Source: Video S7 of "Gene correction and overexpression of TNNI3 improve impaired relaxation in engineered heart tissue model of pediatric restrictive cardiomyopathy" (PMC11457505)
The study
The authors made human induced pluripotent stem cells (iPSCs) from a child with restrictive cardiomyopathy carrying a heterozygous TNNI3 R170W mutation (cardiac troponin I). They differentiate them towards cardiomyocytes, build heart tissues, and test what correcting the mutation or adding normal TNNI3 does to calcium and contraction.

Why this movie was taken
It is part of the basic description of the R170W line given a stably integrated normal TNNI3 gene (piggyBac vector), after cardiac differentiation. Green is EGFP from the added TNNI3-EGFP construct; it is not a calcium indicator. The text does not make clear whether EGFP is fused to TNNI3. Differentiation was done in floating embryoid bodies; the rounded green bodies are probably these, but the caption does not say so. Single field, 640 by 480 pixels, about 200 frames. Day of differentiation, frame interval, scale and any electrical pacing are not stated.

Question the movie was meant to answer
After cardiac differentiation, do the cells carrying the added gene show EGFP, and what, if any, movement do they show?

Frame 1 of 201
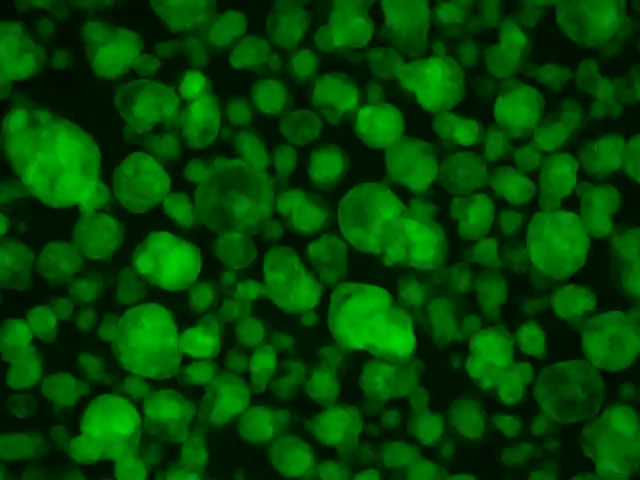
These are most likely floating embryoid bodies: clusters of patient iPSCs pushed toward the cardiac lineage, in which cardiomyocytes usually sit among other cell types. In a cardiomyocyte, each action potential raises cytosolic calcium. Calcium binds troponin C, the grip of troponin I on actin loosens, myosin pulls, and calcium removal lets troponin I restore relaxation. Restrictive cardiomyopathy impairs filling, and in skinned fibres troponin I carrying R170W strongly raised calcium sensitivity (PMC7077804), which should favour slow or incomplete relaxation. The piggyBac insert supplies normal TNNI3 beside the R170W allele, presumably so that normal protein can compete for places on the thin filament.

Many bodies carry EGFP, so the transgene is still expressed after differentiation, or its protein persists. A body without EGFP would be invisible here, so the positive fraction cannot be judged. Intensity differs between and within bodies, which could reflect expression level, but also tissue thickness and focus. Lobed bodies suggest aggregates that have fused, while a few dimmer ones with mottled interiors may be partly hollow, as cystic embryoid bodies often are. EGFP does not by itself identify cardiomyocytes, and no sarcomeres are resolved. One frame cannot show contraction; that needs bodies that deform and recover repeatedly, seen as shape change rather than brightness.

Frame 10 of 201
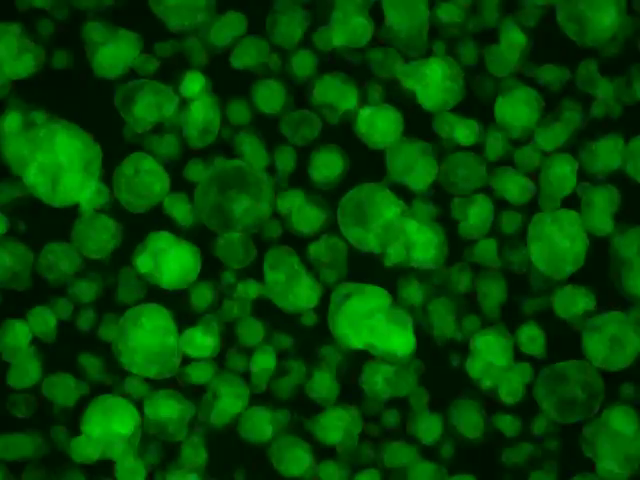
The large lobed body starts a beat. Its free outer end holds still at first, then from about frame 8 pushes outward and is nearly fully displaced by frame 10, by roughly 5% of the body's length. The deeper tissue shifts the other way by a smaller amount, and the small body beneath is tugged along. Most neighbours do not share the movement, so stage drift cannot explain it. The first six frames are nearly identical through video compression, so earlier movement could be hidden.

A stroke this sudden suggests that the body contains cardiomyocytes coupled well enough to act together, probably through gap junctions and adhesion junctions, with calcium-triggered cross-bridge cycling supplying the force. Contracting regions could squeeze softer tissue outward, since cell volume hardly changes; release of an earlier contraction would look similar, so one stroke does not show which shape bears force. Other cell types may simply be carried along. EGFP intensity stays essentially steady, as expected for a stable reporter.

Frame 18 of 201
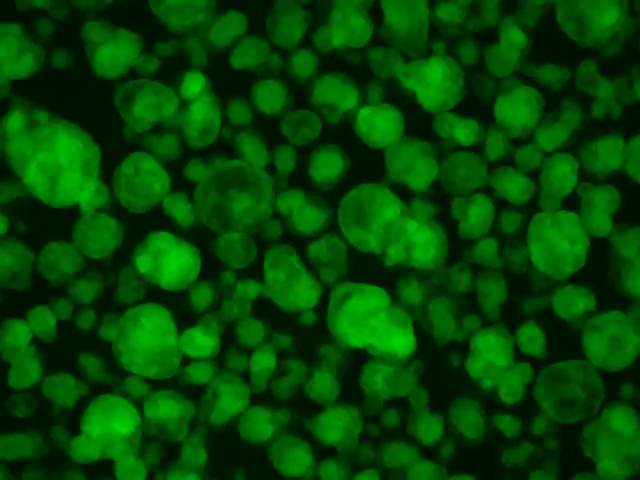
The large lobed body relaxes from its first stroke if the outward push was the contraction. Its free outer end reaches its farthest point near frame 13, then eases back toward the body and has covered more than half the distance by frame 18. The push took only a few frames and the return is more gradual, as expected when calcium is pumped back into the sarcoplasmic reticulum, troponin I again restrains cross-bridges and the tissue recoils. Recovery toward the earlier outline makes a passive knock less likely. The trigger could be spontaneous pacemaking, since pacing is not stated.

The strongly EGFP-positive folded body near the centre beats too: from about frame 12 its lobes shift together by a small amount, and they are already returning at the end of the interval. It starts several frames after the large lobed body, so the two are probably driven by separate pacemakers. EGFP intensity is steady, and this motion cannot reveal how the added TNNI3 affects relaxation.

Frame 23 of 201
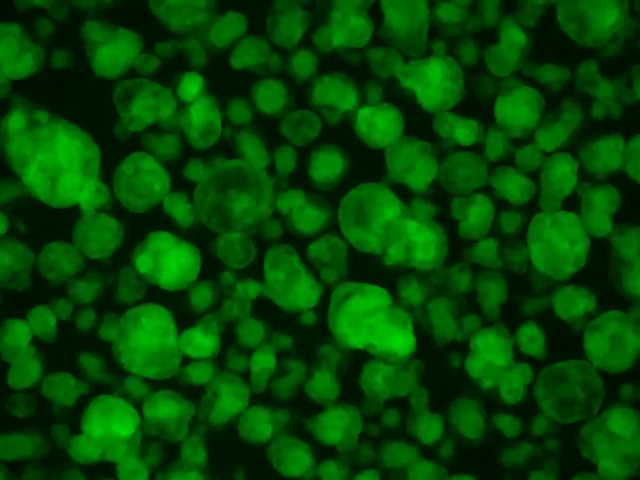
A second group now beats: within a few frames from about frame 19, a lobed body and the small, strongly EGFP-positive body beside it swing together away from the elongated body. The lobed body's outer lower edge moves farthest, and the elongated body shifts slightly the opposite way. Parts that separate at the same moment point to active force inside the group rather than drift or settling, probably from coupled cardiomyocytes, with the small body pulled through its contacts. A return is still needed to complete the beat.

Two more bodies start almost together with it: a large body at the edge of the field draws in near frame 20, and a strongly EGFP-positive rounded body joined to smaller lobes dips near frame 21. The large lobed body is meanwhile finishing its slow return and makes no new stroke. Beating is therefore not confined to one aggregate, although the starts differ enough for each to have its own pacemaker. EGFP stays steady throughout, showing continued reporter presence and nothing about calcium.

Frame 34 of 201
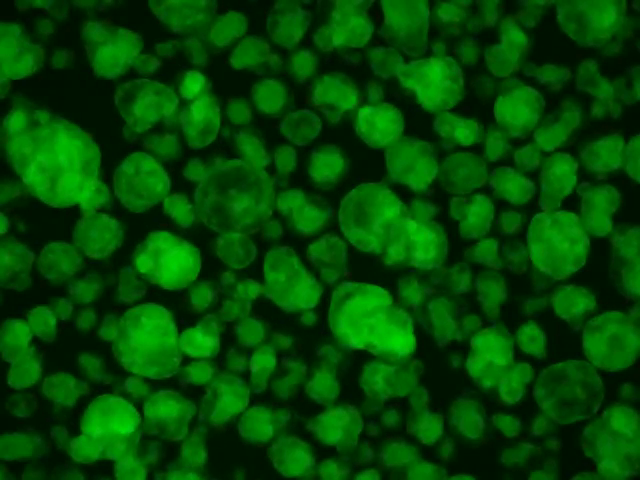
The second group relaxes. The lobed body and its small, strongly EGFP-positive neighbour swing back toward the elongated body, with about half the distance recovered near frames 27 to 29 and nearly all of it by frame 34. The elongated body returns as well. A fast displacement followed by a slower return to the same place fits a calcium-triggered contraction and elastic recoil much better than settling or fluid movement.

The large body at the edge of the field and the rounded body joined to smaller lobes also return, each completing a first cycle. The large lobed body stays close to its starting shape, in the pause after its stroke. These movements are a few percent of body size or less, so a beating body can look quiet at a glance. EGFP keeps nearly the same brightness through each cycle, so the reporter does not track force or calcium.

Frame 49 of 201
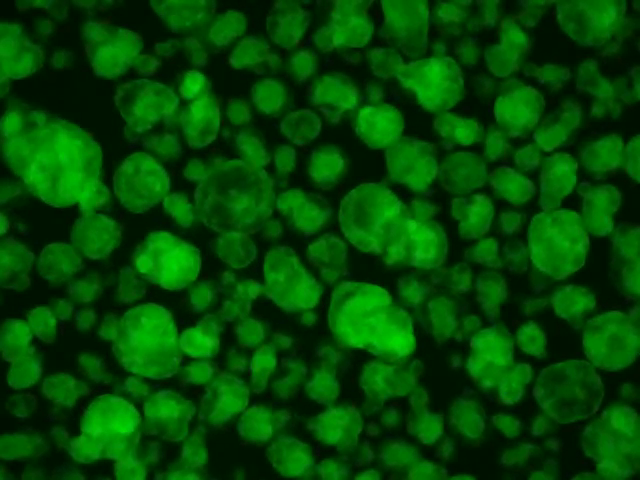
The large lobed body fires again, probably as its coupled cardiomyocytes are excited together. It holds nearly one outline for most of the interval, then at frame 49 its free end pushes outward and the body lengthens, while the small body beneath shifts toward the same side. This repeats the stroke that began near frame 8, about 41 frames earlier. The fast departure from a long-held shape suits a calcium-triggered twitch, with contracting regions squeezing softer tissue outward.

Other aggregates beat in between, each at its own time. A knobbed body shifts and recovers from about frame 36, and the folded body near the centre repeats its movement from about frame 40, some 28 frames after its first. A rounded body joined to a smaller elongated one begins to change shape at the very end. The folded body is thus faster than the large lobed one, which argues against one stimulus driving both. EGFP remains steady, so the signal cannot reveal the calcium transient.

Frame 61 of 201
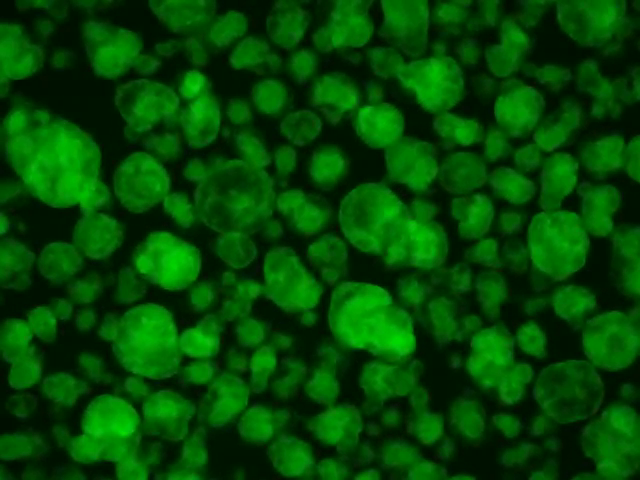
The large lobed body returns from its second stroke. Its free outer end peaks near frame 51, is halfway back by about frame 56 and almost fully back by frame 61, while the tethered end stays nearly fixed. The small body beneath goes back with it, so it is probably pulled through contact. The likely sequence is a calcium-triggered contraction that squeezes softer tissue outward, followed by elastic recoil as calcium is pumped back into the sarcoplasmic reticulum and troponin I again blocks cross-bridges. The outward step takes only two or three frames and the return about ten, which fits the outward shape being the contracted one, though force is not measured.

The rounded body joined to the smaller elongated one narrows by about 2 to 3%, lengthens slightly and then eases back, as if cardiomyocytes shortened around its girth. The rounded body with smaller lobes beats again from about frame 53. EGFP stays steady in all of them.

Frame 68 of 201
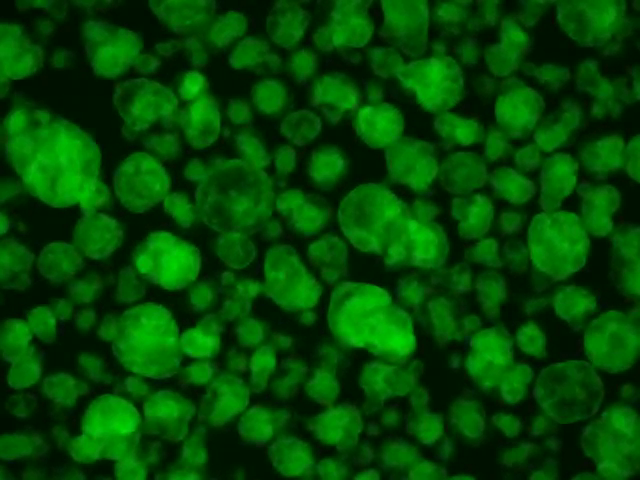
The second group beats again from about frame 64, roughly 45 frames after its first stroke, but more weakly. The lobed body moves away from the elongated body by about half as much as before, the small, strongly EGFP-positive body hardly follows, and the elongated body shifts by a more similar amount. Fewer cells may have been recruited, or the lobed part may have released less calcium.

The large, dim, thin-walled body near the centre starts to move at the end of the interval: its mottled interior shifts and its sides draw in a little. If this body is cystic, as its faint interior suggests, cardiomyocytes in part of its wall could squeeze the fluid-filled core. Slight rotation or a focus change could look similar until it returns. The folded body near the centre also begins another stroke near frame 68, its third at a spacing of about 28 frames.

The large lobed body holds its drawn-in shape between strokes. Different start times are expected of separate aggregates with independent pacemaker activity. EGFP remains steady throughout.

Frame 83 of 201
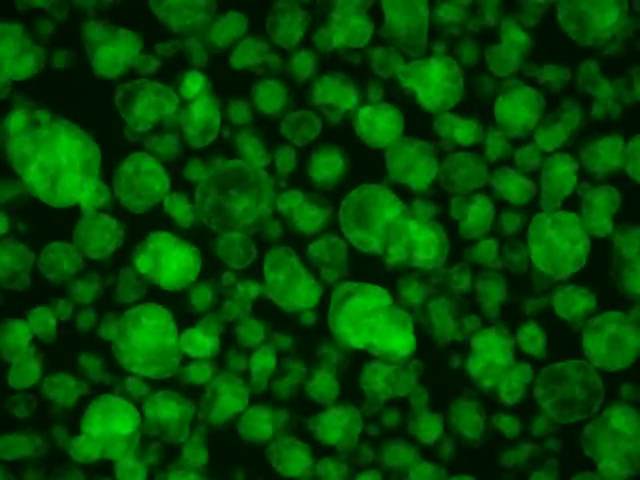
Several bodies complete beats while the large lobed body rests. The dim, probably cystic body near the centre reaches its farthest displacement around frame 73 and is back near its earlier position by the early eighties. The return is gradual and its interior moves as one, consistent with brief shortening of cardiomyocytes in part of the wall followed by elastic recoil, though a small rotation is not excluded.

The strongly EGFP-positive folded body shifts and recovers again within about ten frames. The large body at the edge of the field draws in near frame 71 and releases by about frame 80, repeating its movement near frame 20 after some 51 frames. The second group eases back from its weaker stroke. These rhythms differ, from about 28 frames in the folded body to about 51 in the edge body, as expected if each aggregate follows its own pacemaker.

EGFP holds steady across bodies in motion and at rest.

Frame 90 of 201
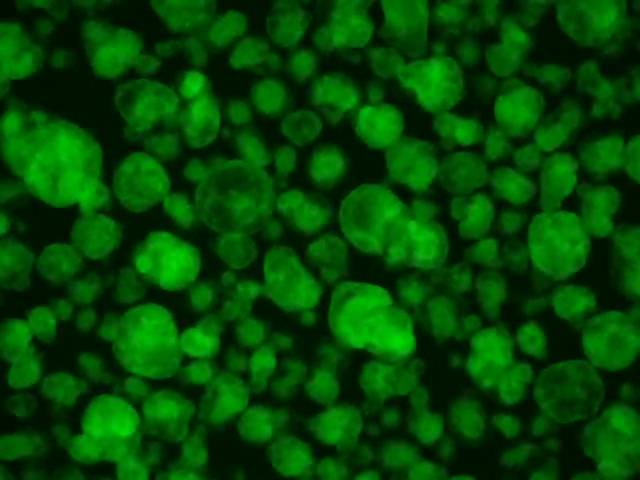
The large lobed body deforms again after its pause, probably because its coupled cardiomyocytes have fired another action potential. It keeps its drawn-in outline at first. From frame 88 its free outer end pushes outward and its outline lengthens, reaching almost full displacement by frame 90, while the opposite end stays nearly fixed. The size and direction match the earlier strokes, as expected if the same contractile region squeezes the same softer tissue each time. Onsets near frames 8, 49 and 88 are about 40 frames apart, so the rhythm is fairly regular. No return is visible yet.

The small body beneath shifts the same way, supporting a mechanical link, though weak contraction of its own is not excluded.

The rounded body joined to smaller lobes also beats from about frame 85, some 32 frames after its previous stroke, so it runs faster than the large lobed body. The dim, probably cystic body stays at rest. EGFP intensity is steady in moving and quiet bodies.

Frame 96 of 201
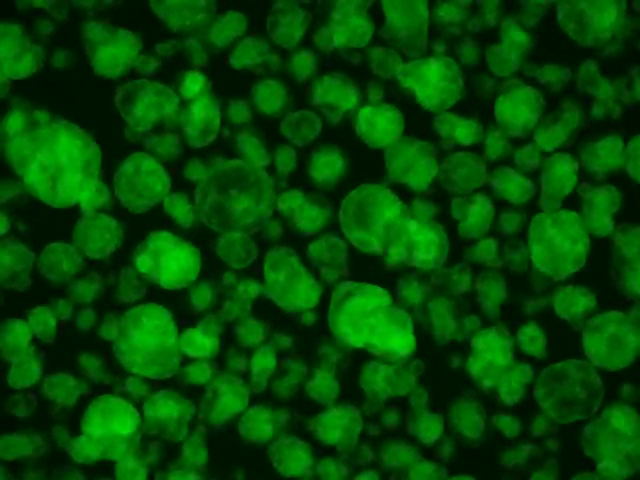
The large lobed body begins to relax. Its free outer end is farthest out near frame 92, then eases back toward the body and has covered about half the distance by frame 96, while the opposite end hardly moves. The return is already slower than the outward push, which took two or three frames. This again suits a contraction that pushes softer tissue outward, then recoil as calcium falls and cross-bridges detach. Without a frame interval it cannot be read as slow or normal relaxation. The small body beneath moves back with the inward pull, fitting a mechanical link.

Other bodies start strokes during the same return. The knobbed body shifts from about frame 91, its second movement after some 55 frames, and the rounded body joined to the smaller elongated one begins to change shape near frame 96, about 47 frames after its previous stroke. Each aggregate therefore keeps its own timing. EGFP stays steady, so brightness does not report which body is contracting.

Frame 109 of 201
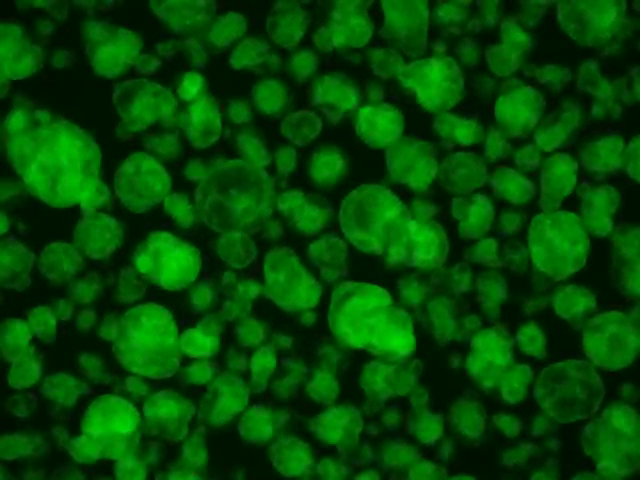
The second group contracts again, strongly this time. It keeps one outline almost throughout, then at the very end, near frame 109, the lobed body swings away from the elongated body and changes shape along its lower edge, while the small bright body is drawn after it. The elongated body shifts slightly the opposite way. This repeats the strokes near frames 19 and 64, so the group beats about every 45 frames, and the displacement is again large after the weak one. Coupled cardiomyocytes firing together probably supply the force, with the small body pulled through adhesion.

The folded body near the centre makes another complete beat early in the interval. The rounded body joined to the smaller elongated one narrows, lengthens slightly and is mostly back by the end. The large lobed body finishes easing in at its free end by about frame 102 and then rests.

Such different timing suggests independent spontaneous pacemakers. EGFP is steady, so the reporter persists but reveals nothing about calcium.

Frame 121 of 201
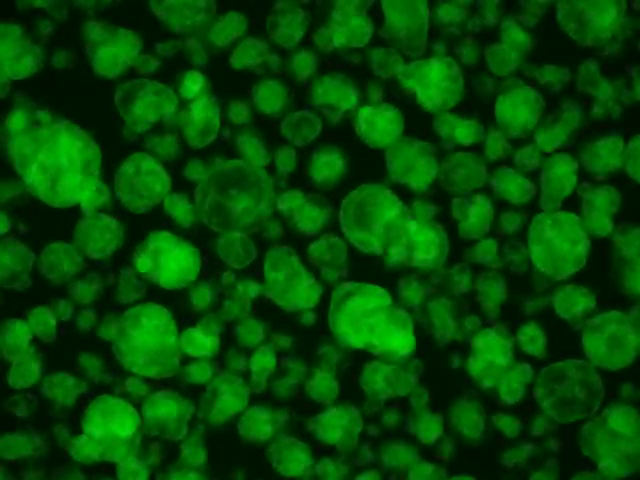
The second group relaxes. The lobed body is farthest from the elongated body near frame 113, then eases back and is more than halfway home by about frame 118. Its lower edge recovers its outline, the small, strongly EGFP-positive body moves up with it, and the elongated body returns too. The outward swing took about two to four frames and the return is slower, which suggests that the separated shape is the contracted one, with recoil as calcium is pumped away and troponin I again restrains actin.

The large body at the edge of the field starts a third stroke near frame 120, about 50 frames after its last, so its change of shape is a repeated beat rather than a single rotation. The rounded body joined to smaller lobes dips again near frame 118, keeping its spacing of about 32 frames.

The large lobed body stays drawn in and quiet, out of step with all of these, as expected of separate pacemakers. EGFP holds steady in moving and quiet bodies.

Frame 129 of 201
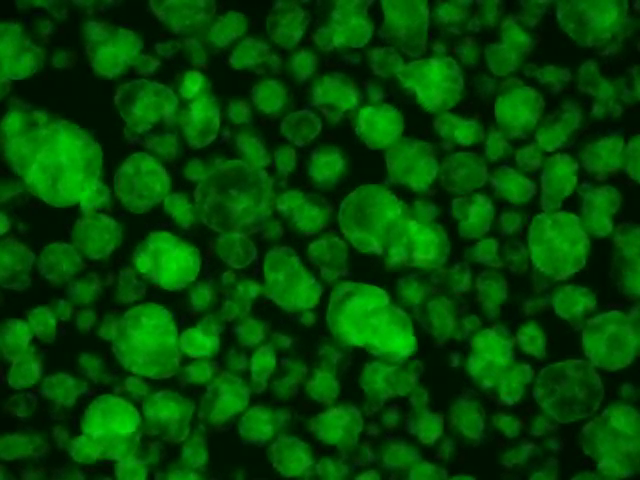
The large lobed body starts another stroke at frame 129, probably because its coupled cardiomyocytes have been excited together again. It holds its drawn-in outline almost throughout. In the last step its free outer end pushes outward and its internal bright regions shift, while the opposite end hardly moves. The small body beneath is nudged the same way again, fitting mechanical contact.

The same deformation began near frames 8, 49 and 88, so successive onsets are 39 to 41 frames apart, as expected of a steady spontaneous pacemaker. In each full cycle the free end is displaced by more than half for only about eight frames, a fifth of the cycle, and it leaves faster than it returns. That makes the extended shape the likelier contracted state, with active regions squeezing softer tissue outward, though force is not measured.

The folded body near the centre begins its fifth beat near frame 126, and the body at the edge of the field releases. The second group finishes its return and stays quiet. EGFP remains steady.

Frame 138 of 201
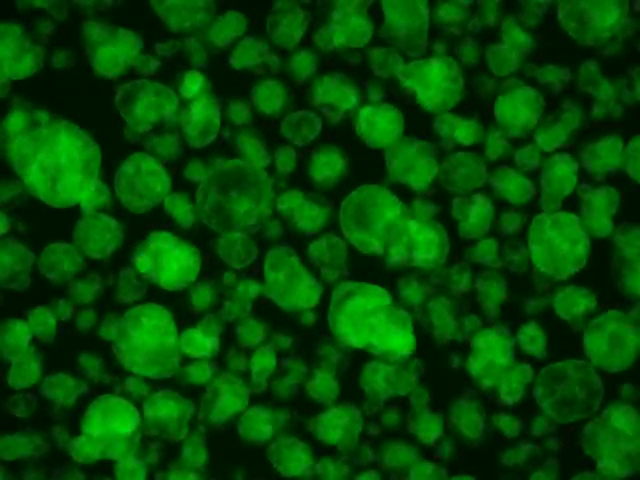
The large lobed body is returning from its fourth outward stroke, probably as its cardiomyocytes clear calcium, cross-bridges detach and the tissue recoils. Its free outer end is farthest out near frame 132 and about halfway back by frame 137; its internal bright regions shift toward their earlier pattern and the opposite end hardly moves. The return is spread over several frames rather than made in one step, as expected of elastic relaxation, although an active inward pull would look similar. Without a frame interval it gives no relaxation rate.

The strongly EGFP-positive folded body near the centre completes another beat, back by about frame 136; its strokes come every 28 to 29 frames. The dim, probably cystic body moves again from about frame 136 in the same direction and by nearly the same amount as at frame 68. A repeat like this favours contraction of part of its wall over chance rotation, though its timing is looser than that of the other bodies. The second group stays quiet, and EGFP shows no sustained change with movement.

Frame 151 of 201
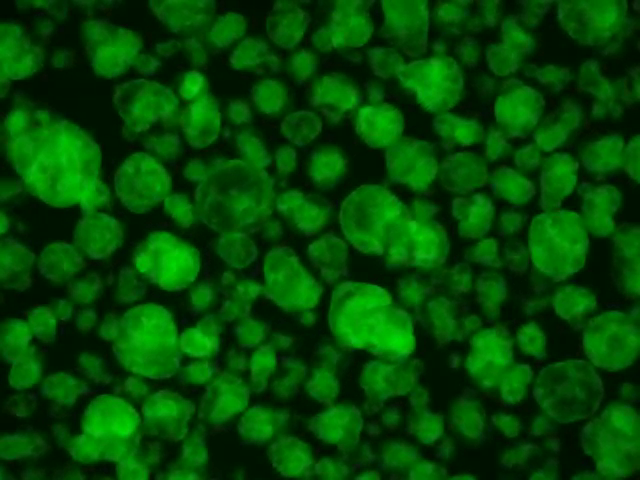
The rounded body joined at one end to a smaller elongated one contracts again. From about frame 143 it narrows by 2 to 3%, lengthens slightly and takes on a squarer end against its neighbour. Cardiomyocytes shortening around its girth could squeeze the tissue lengthwise at nearly constant volume. The same change began near frames 49 and 96, so it beats about every 47 frames, and a repeat at that spacing makes rotation unlikely. It has not yet returned at the end of the interval.

In the second group, the lobed body starts to edge away from the elongated body near frame 151, and the small, strongly EGFP-positive body begins to follow. The interval since the last stroke is about 42 frames, close to the earlier ones.

The rounded body with smaller lobes dips again near frame 150. The large lobed body completes its return and stays drawn in, as expected between beats. EGFP remains steady in moving and quiet bodies.

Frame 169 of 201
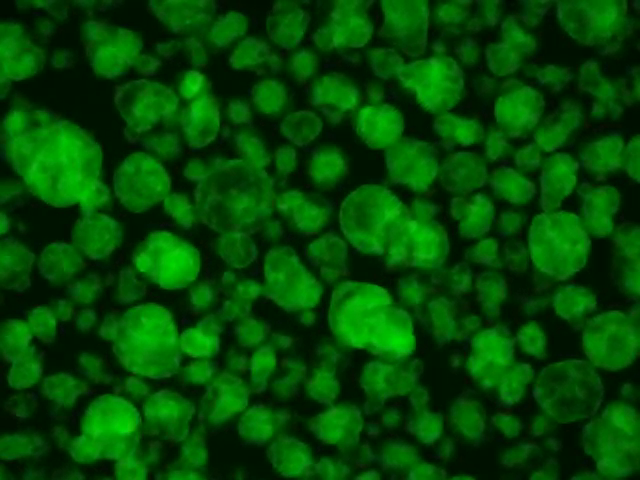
The large lobed body begins another stroke at frame 169, probably as its coupled cardiomyocytes are excited together again. It holds its drawn-in outline through most of the interval, then in the last step its free outer end starts outward and its internal bright regions rearrange. This onset comes 40 frames after the one near frame 129, which supports steady pacing by the tissue itself.

The second group finishes a weak stroke: the lobed body reaches only about half its usual displacement near frame 153 and is back by about frame 165. Its strokes so far run strong, weak, strong, weak. Alternating strong and weak beats, called alternans, occur in other human iPSC cardiomyocytes and are linked there to calcium handling by the sarcoplasmic reticulum (PMC11666346). Excitation reaching part of the group only on every second beat would look the same.

The rounded body joined to the smaller elongated one becomes shorter and broader again, completing its cycle, and the folded body beats once more from about frame 155. EGFP stays steady, so these shape changes do not depend on reporter brightness.

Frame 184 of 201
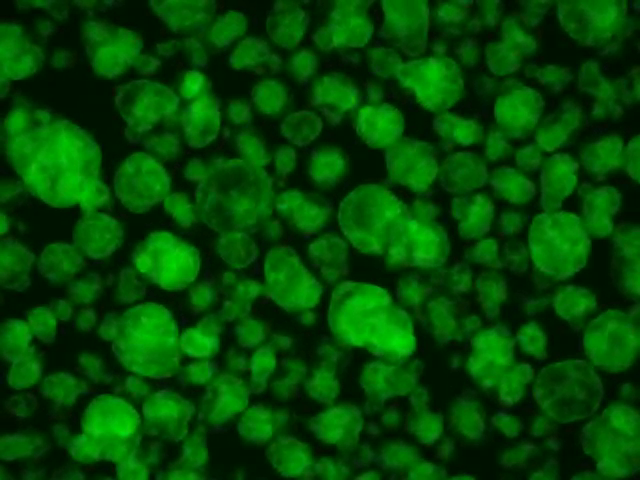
The large lobed body completes its stroke, probably relaxing as its cardiomyocytes pump calcium back into stores and troponin I again restrains cross-bridges. Its free end is farthest out near frame 173, halfway back near frame 177 and almost fully back by frame 184. A brief extended phase followed by a long quiet one matches the earlier cycles, which again favours the extended shape as the contracted state.

The large body at the edge of the field makes its fourth stroke from about frame 172 and is largely back by the end. Late on, several bodies start within a few frames of each other: the rounded body with smaller lobes and the dim, probably cystic body near frame 182, then the knobbed and folded bodies near frame 184. Their previous intervals differ, so this crowding is probably coincidence rather than a shared trigger. The round lobe of a fused body near the centre also edges outward slightly from its partner near frame 182, as it did near frames 65 and 125, which makes a slow weak beat more likely than rotation.

The second group and the rounded body joined to the smaller elongated one rest. EGFP stays steady.

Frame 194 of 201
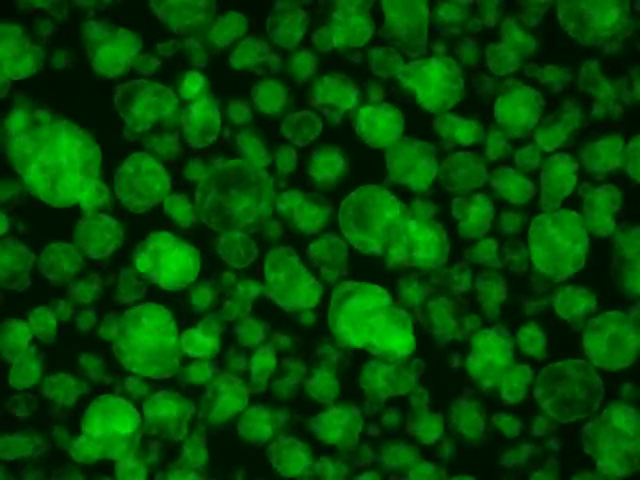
The rounded body joined to the smaller elongated one contracts again. It holds its rounder outline at first, then from about frame 190 narrows, lengthens slightly relative to its width and takes on the squarer end against its neighbour. This comes some 47 frames after the stroke near frame 143, in step with those near frames 49 and 96, and fits cardiomyocytes shortening around its girth. The shape is still held at the end, so this return is not yet seen.

In the second group, the lobed body starts to move away from the elongated body near frame 194 and its lower edge shifts again, about 43 frames after the last stroke. The folded body near the centre and the knobbed body ease back from theirs. The knobbed body had started near frames 36, 91 and 183, with no clear stroke between the last two, so its pacemaker may have paused or one impulse may have failed to excite it.

The large lobed body stays drawn in, as expected between its strokes. Intervals that differ from body to body suggest separate spontaneous pacemakers; a shared pacing stimulus would more likely align them. EGFP stays steady throughout.

